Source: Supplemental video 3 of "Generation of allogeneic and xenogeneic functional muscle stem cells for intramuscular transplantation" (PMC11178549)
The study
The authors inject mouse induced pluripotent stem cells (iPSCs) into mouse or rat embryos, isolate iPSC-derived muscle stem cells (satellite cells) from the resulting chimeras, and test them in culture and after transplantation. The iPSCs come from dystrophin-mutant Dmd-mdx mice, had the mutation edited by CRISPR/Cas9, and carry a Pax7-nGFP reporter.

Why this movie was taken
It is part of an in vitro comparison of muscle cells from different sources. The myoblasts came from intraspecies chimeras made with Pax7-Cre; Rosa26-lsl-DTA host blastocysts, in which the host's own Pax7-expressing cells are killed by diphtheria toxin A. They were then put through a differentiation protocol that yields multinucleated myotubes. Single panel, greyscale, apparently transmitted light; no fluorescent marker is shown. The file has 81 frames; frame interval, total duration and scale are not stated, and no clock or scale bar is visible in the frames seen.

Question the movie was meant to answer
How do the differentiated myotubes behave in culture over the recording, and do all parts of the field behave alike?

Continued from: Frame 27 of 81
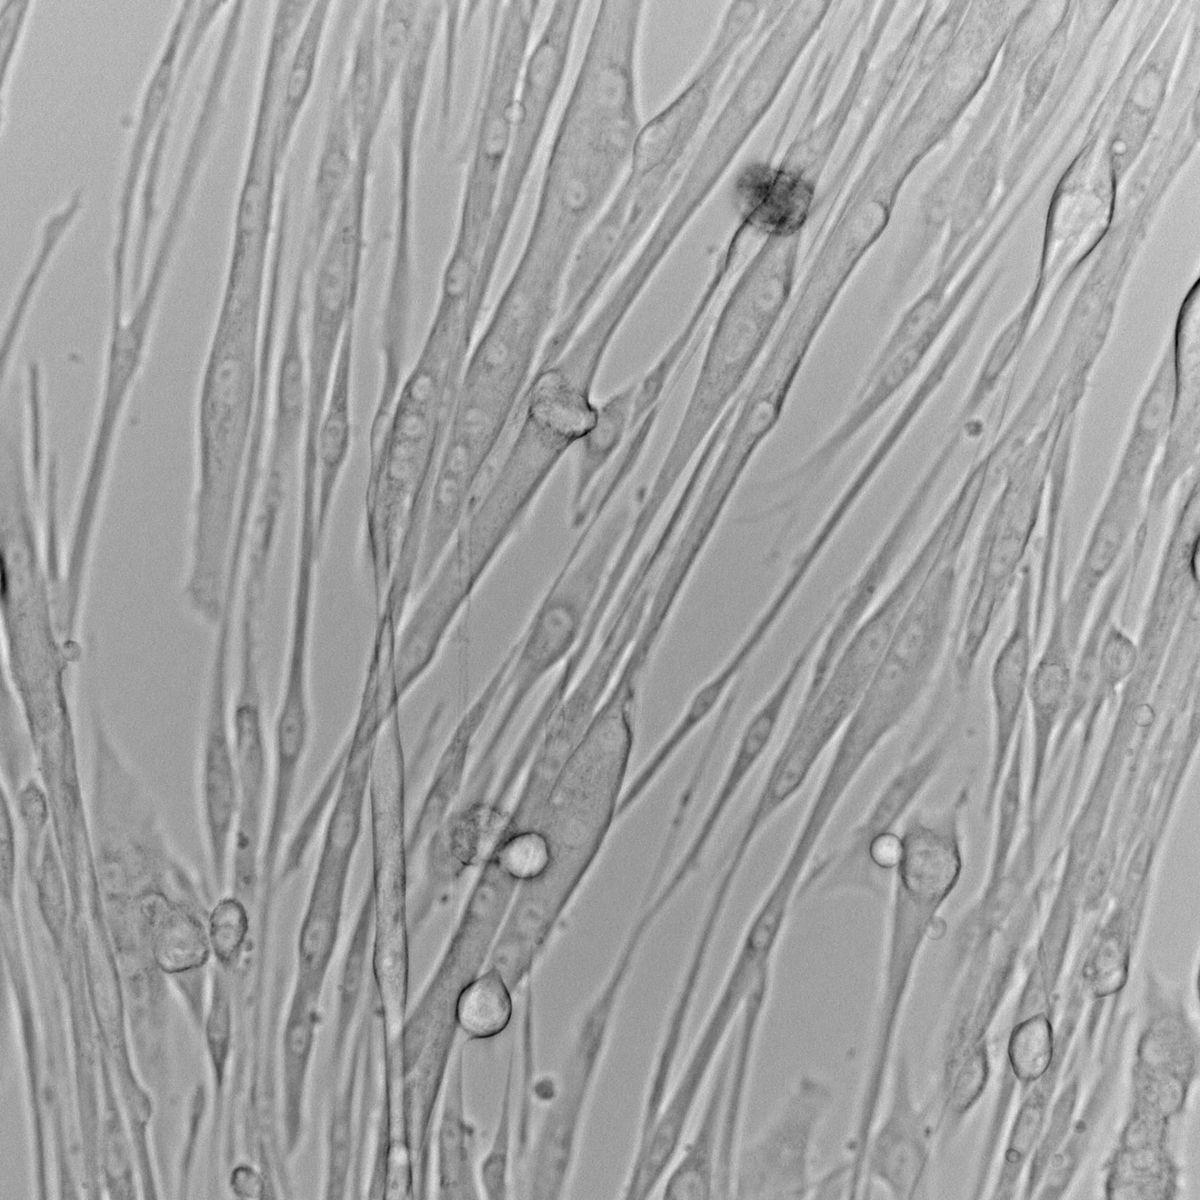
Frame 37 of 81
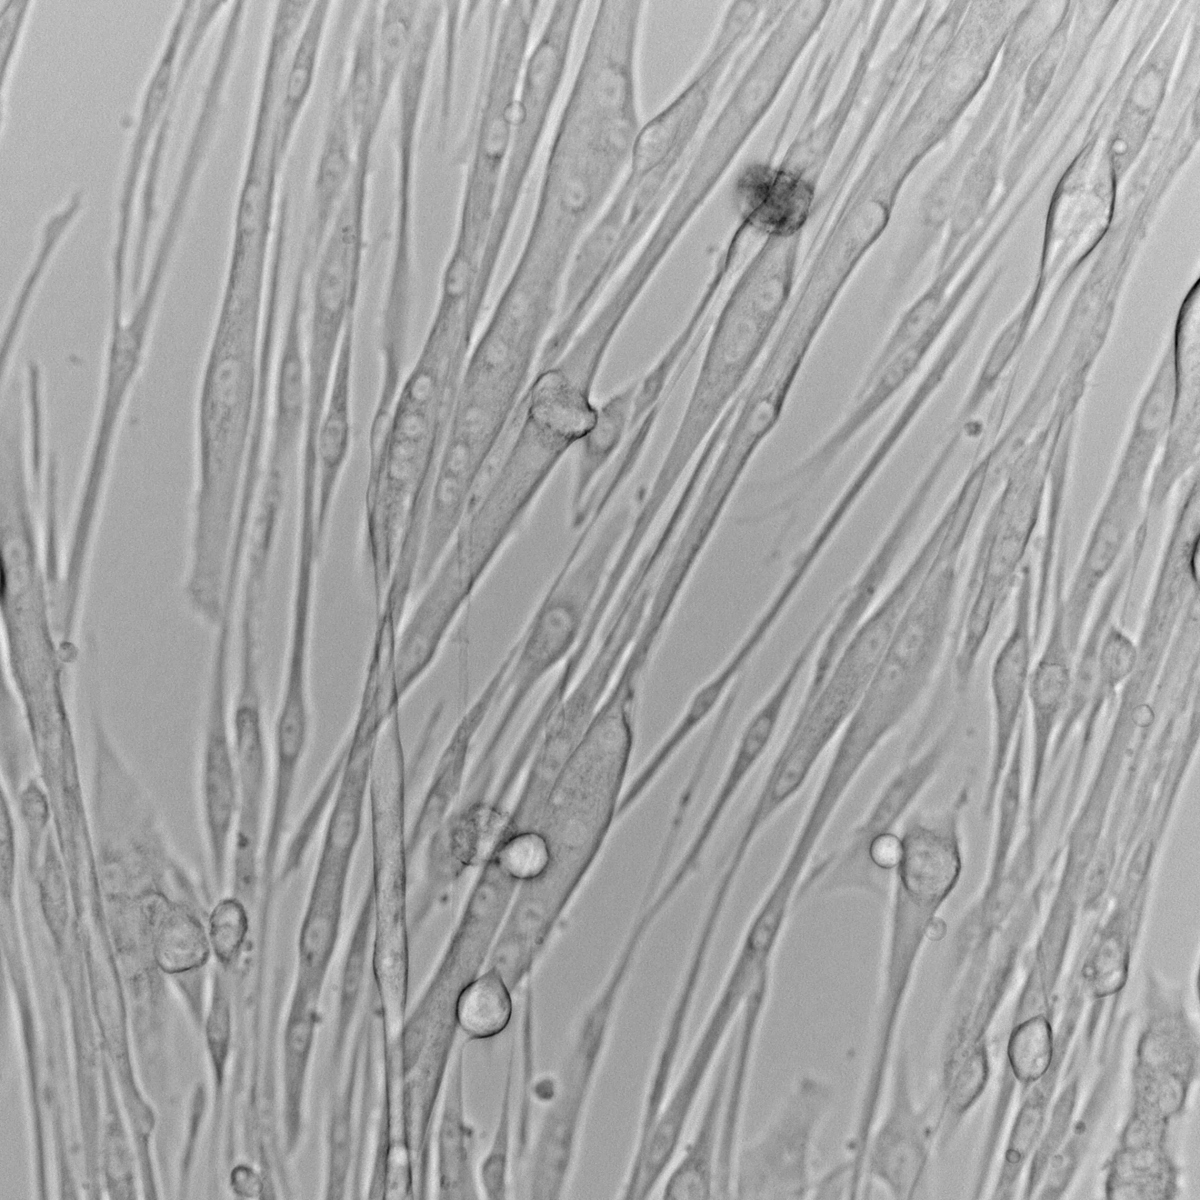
A new fibre fires in this interval, and the outermost bundle speeds up. At frame 33 the myotube passing beneath the narrow crossing fibre twitches: its lower nuclei jump toward the crossing by about a fifth of a nuclear length and mostly slide back by frame 36. Above the crossing, the bright cleft beside a wide multinucleated tube narrows in the same frame, as if that tube thickened. The neighbouring tube that carries a dark-edged rounded cell moves most at frame 34, one frame later. That order could mean excitation passed between them or simply mechanical pulling. Cultured rat myotubes can be electrically interconnected, firing in near synchrony or with propagating spikes (PMC5095645).

The outermost bundle is shortened at frames 27, 30, 32 and 35 and extended at frames 29, 33 and 36 to 37. Its beats now come every two to five frames, where they came every five to six before. Faster recovery of membrane excitability could do this, if the frames are evenly spaced. Frame 37 catches it extended, opposite to frame 15.

The line by the spindle-shaped cell shortens at frames 34 and 35, and the clump jerks at frame 30.

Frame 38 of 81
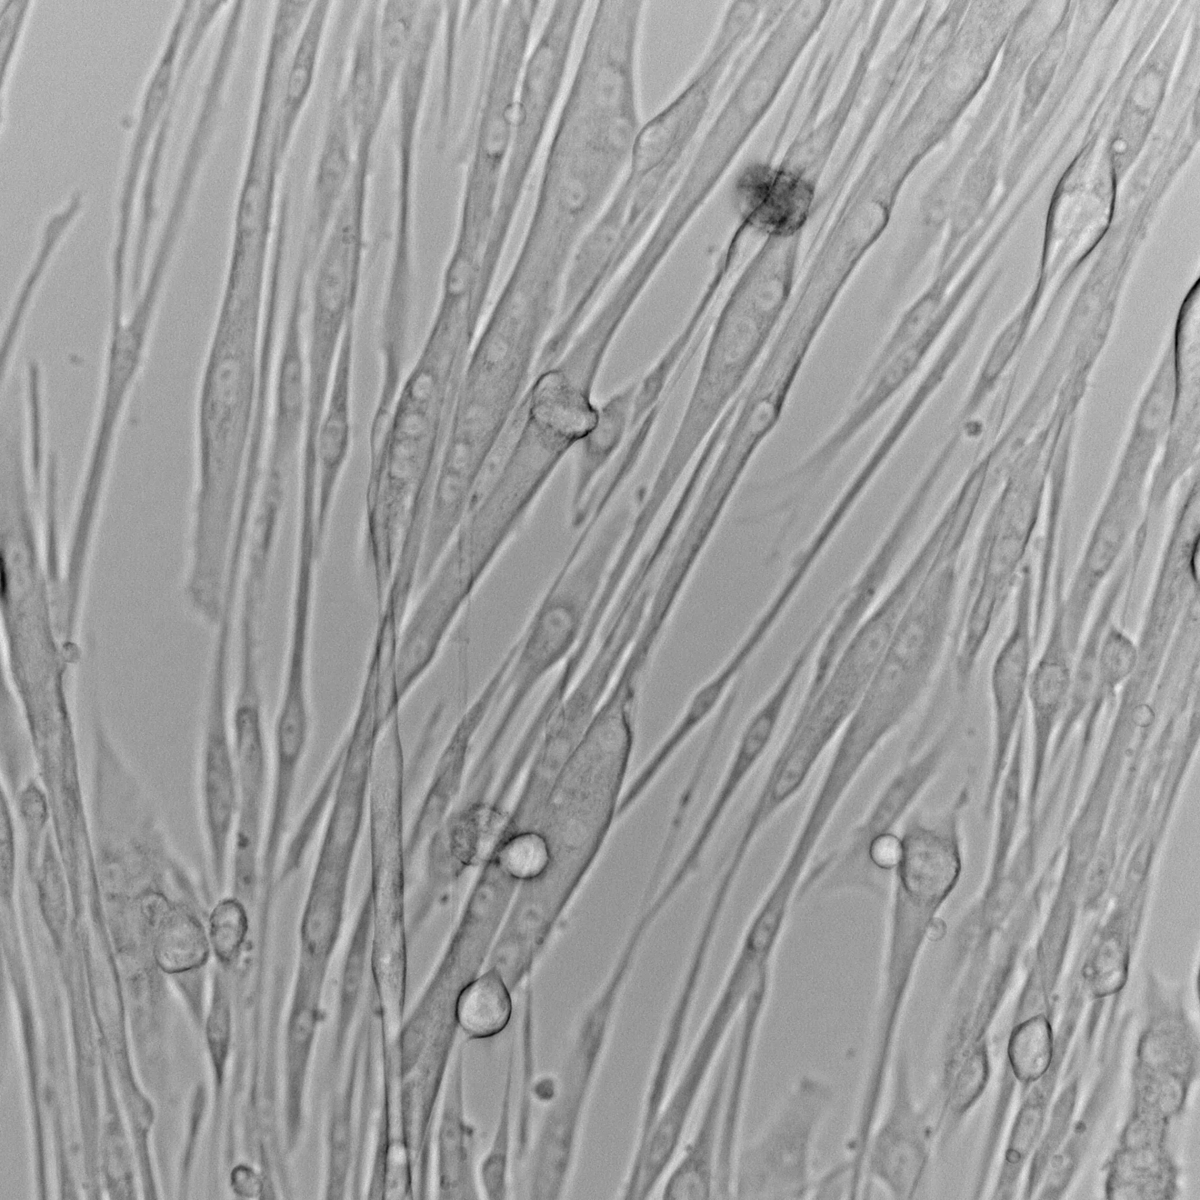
The myotube that twitched at frame 33 contracts again, five frames later. In the tube passing beneath the narrow crossing fibre, the lower nuclei slide along the fibre axis toward the crossing by about a quarter of a nuclear length within a single frame step, and the nucleus above them loses its crisp outline, perhaps as the tube thickens out of focus. The crossing fibre moves much less, and the blunt-ended tube and nearby rounded cells hold their places, so this is not culture drift.

Calcium release in this fibre probably engaged cross-bridges and shortened it, drawing its contents toward a firmer anchor. A second pull in the same direction makes relaxation after an unseen contraction unlikely. The bright cleft above the crossing narrows again, more weakly than at frame 33, so the wide tube beside it seems to take part.

The outermost bundle is meanwhile leaving its extended state, its swelling already about halfway toward the shortened position. The two beat at different intervals, so this overlap need not mean they are linked.

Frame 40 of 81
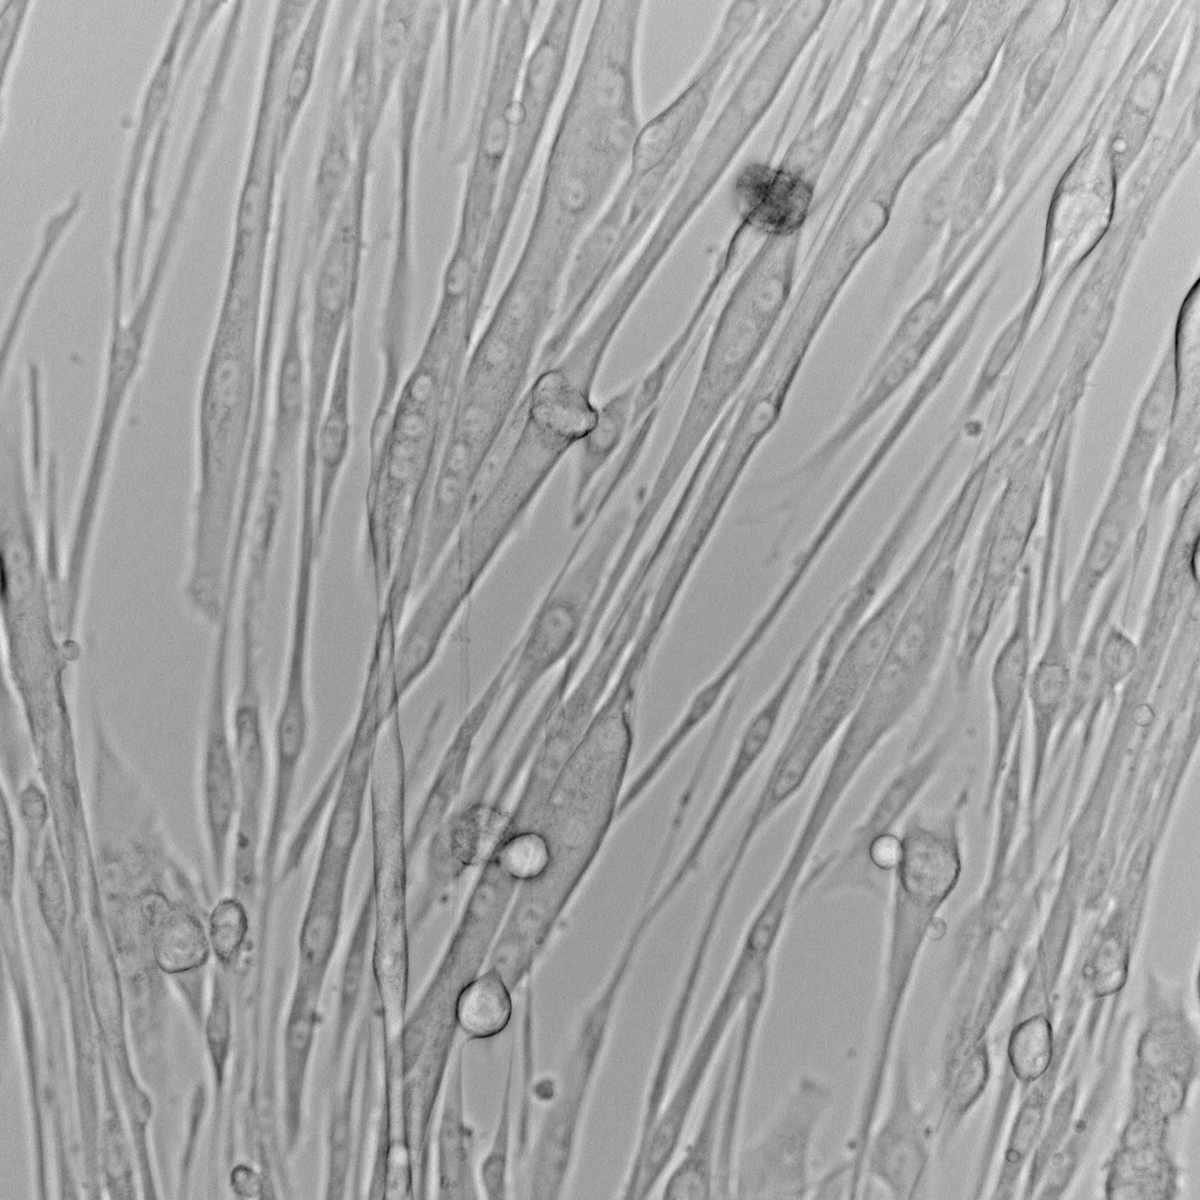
The myotube that shortened at frame 38 relaxes quickly. By frame 39 the lower nuclei beneath the narrow crossing fibre have slid most of the way back, away from the crossing, and the nucleus above them is crisp again by frame 40, as expected if the tube thins and comes back into focus. Most of the recoil takes one frame step, which is faster than after frame 33. Pull and recoil in the same fibre, now seen twice, mark a twitch and not a passive one-way tug.

SERCA is probably pumping calcium back into the sarcoplasmic reticulum, so that cross-bridges detach while the fibre's anchored ends and elastic elements such as titin restore its length. The crossing fibre makes only a small return movement, and the blunt-ended tube holds its place.

The outermost bundle does the opposite: it completes its shortening and is fully contracted at frames 39 and 40, so it is not in step with this tube. The thin fibre at the gap edge twitches at frame 40.

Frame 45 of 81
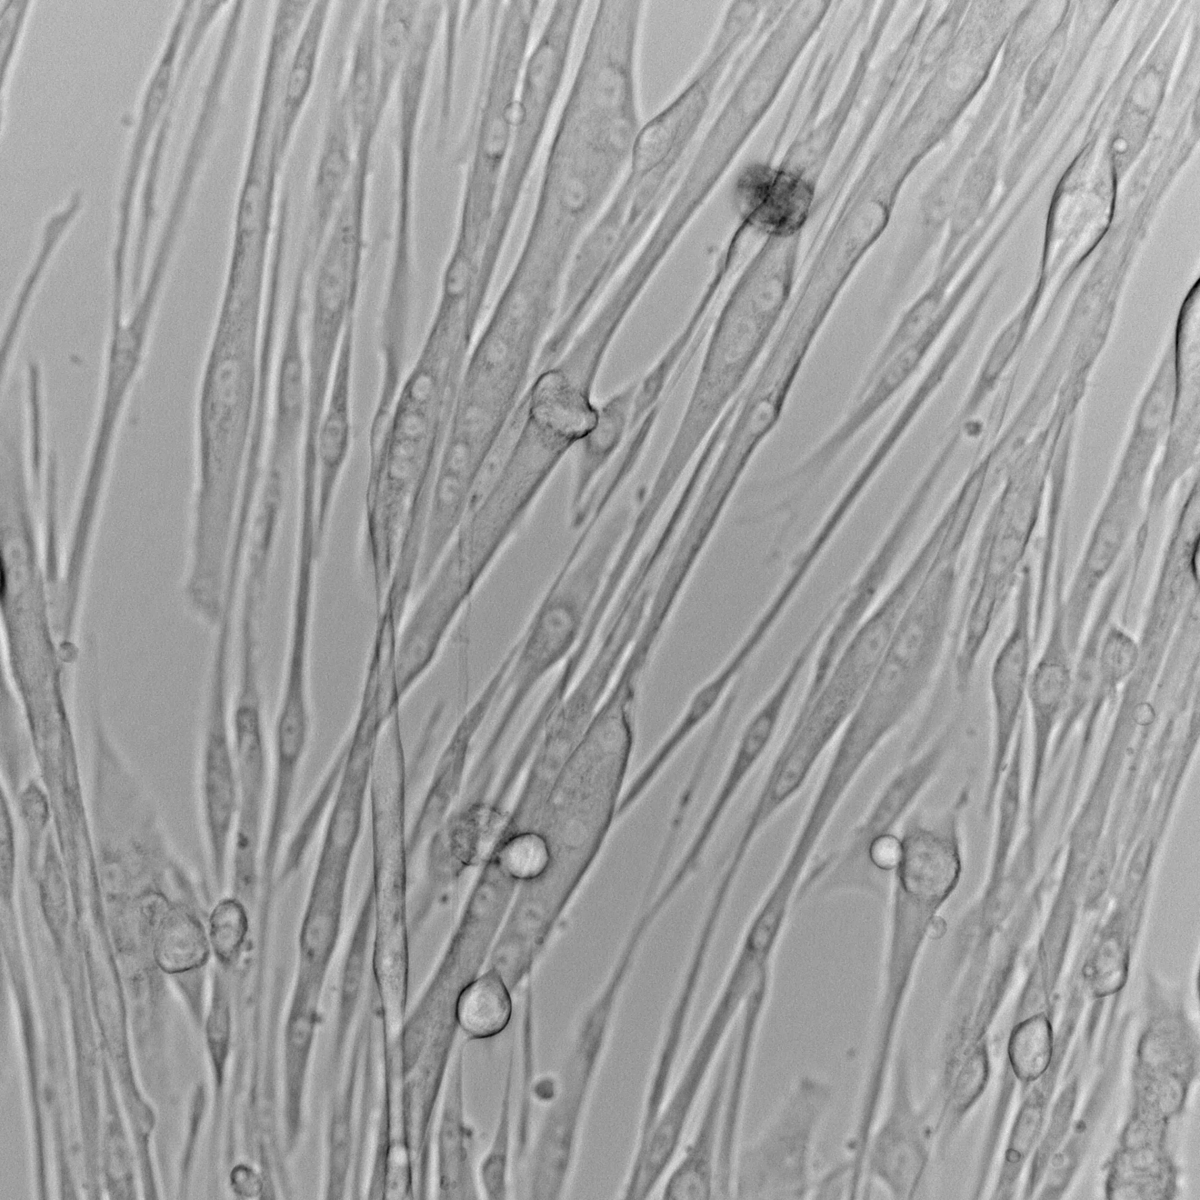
The frame 38 fibre twitches a third time, at frame 44, and is almost back at frame 45. Its lower nuclei jump toward the narrow crossing fibre by about a quarter of a nuclear length and slide most of the way back in one step, and the cleft above the crossing narrows as before. Pulls at frames 33, 38 and 44 come five to six frames apart, so this fibre has its own slow rhythm of calcium release instead of a single chance discharge. The crossing fibre is carried only slightly.

The outermost bundle completes a further cycle, extended at frames 41 and 42, shortened at 43 and 44, and extended again at 45, when its swelling and attached round body lie where they were at frame 37. It beats at a different pace from the frame 38 fibre, so the two probably do not share one pacemaker.

The line by the spindle-shaped cell also shortens at frame 44. The blunt-ended tube stays still.

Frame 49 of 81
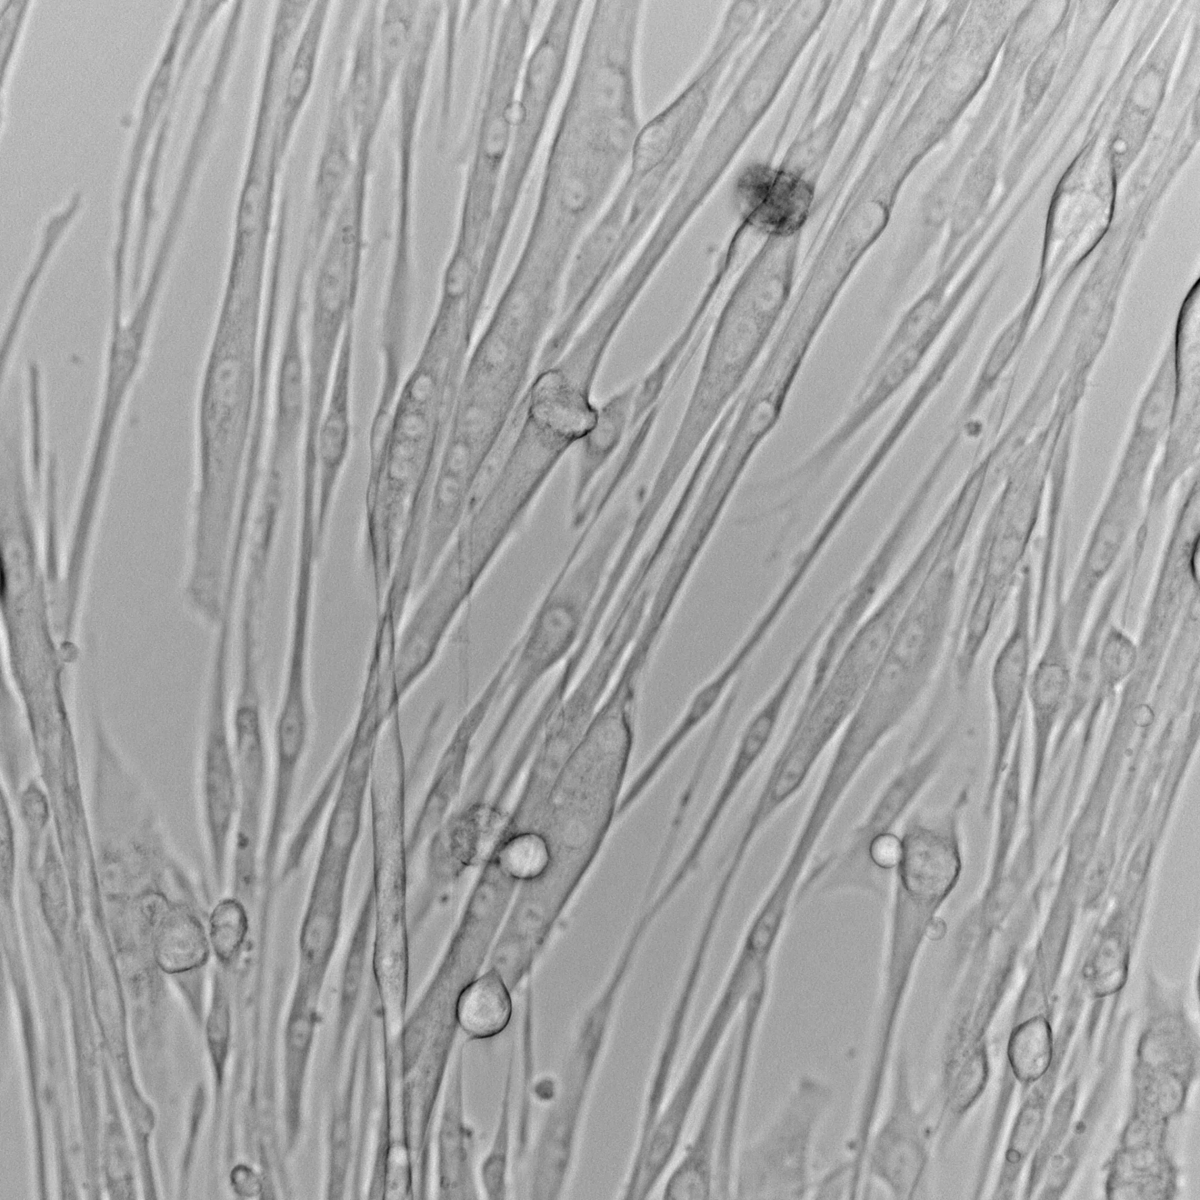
The outermost bundle makes one more full beat: it shortens from frame 46, is fully contracted at frames 47 and 48, and is extended again at frame 49. Its swelling and attached round body end where they were at frame 45 because both frames catch the relaxed state, so matching end positions do not mean rest. Each return to the same length fits an elastic fibre freed of cross-bridge tension once calcium is cleared.

The tube that twitched at frames 33, 38 and 44 is between beats: its nuclei stay sharp and in place beneath the narrow crossing fibre. The thin fibre at the gap edge twitches once, at frame 48.

The blunt-ended tube and most of the wide multinucleated tubes hold their nuclear spacing. Beating, intermittently firing and silent fibres coexist, so the activity in one fibre has not set its quiet neighbours firing in any visible way.

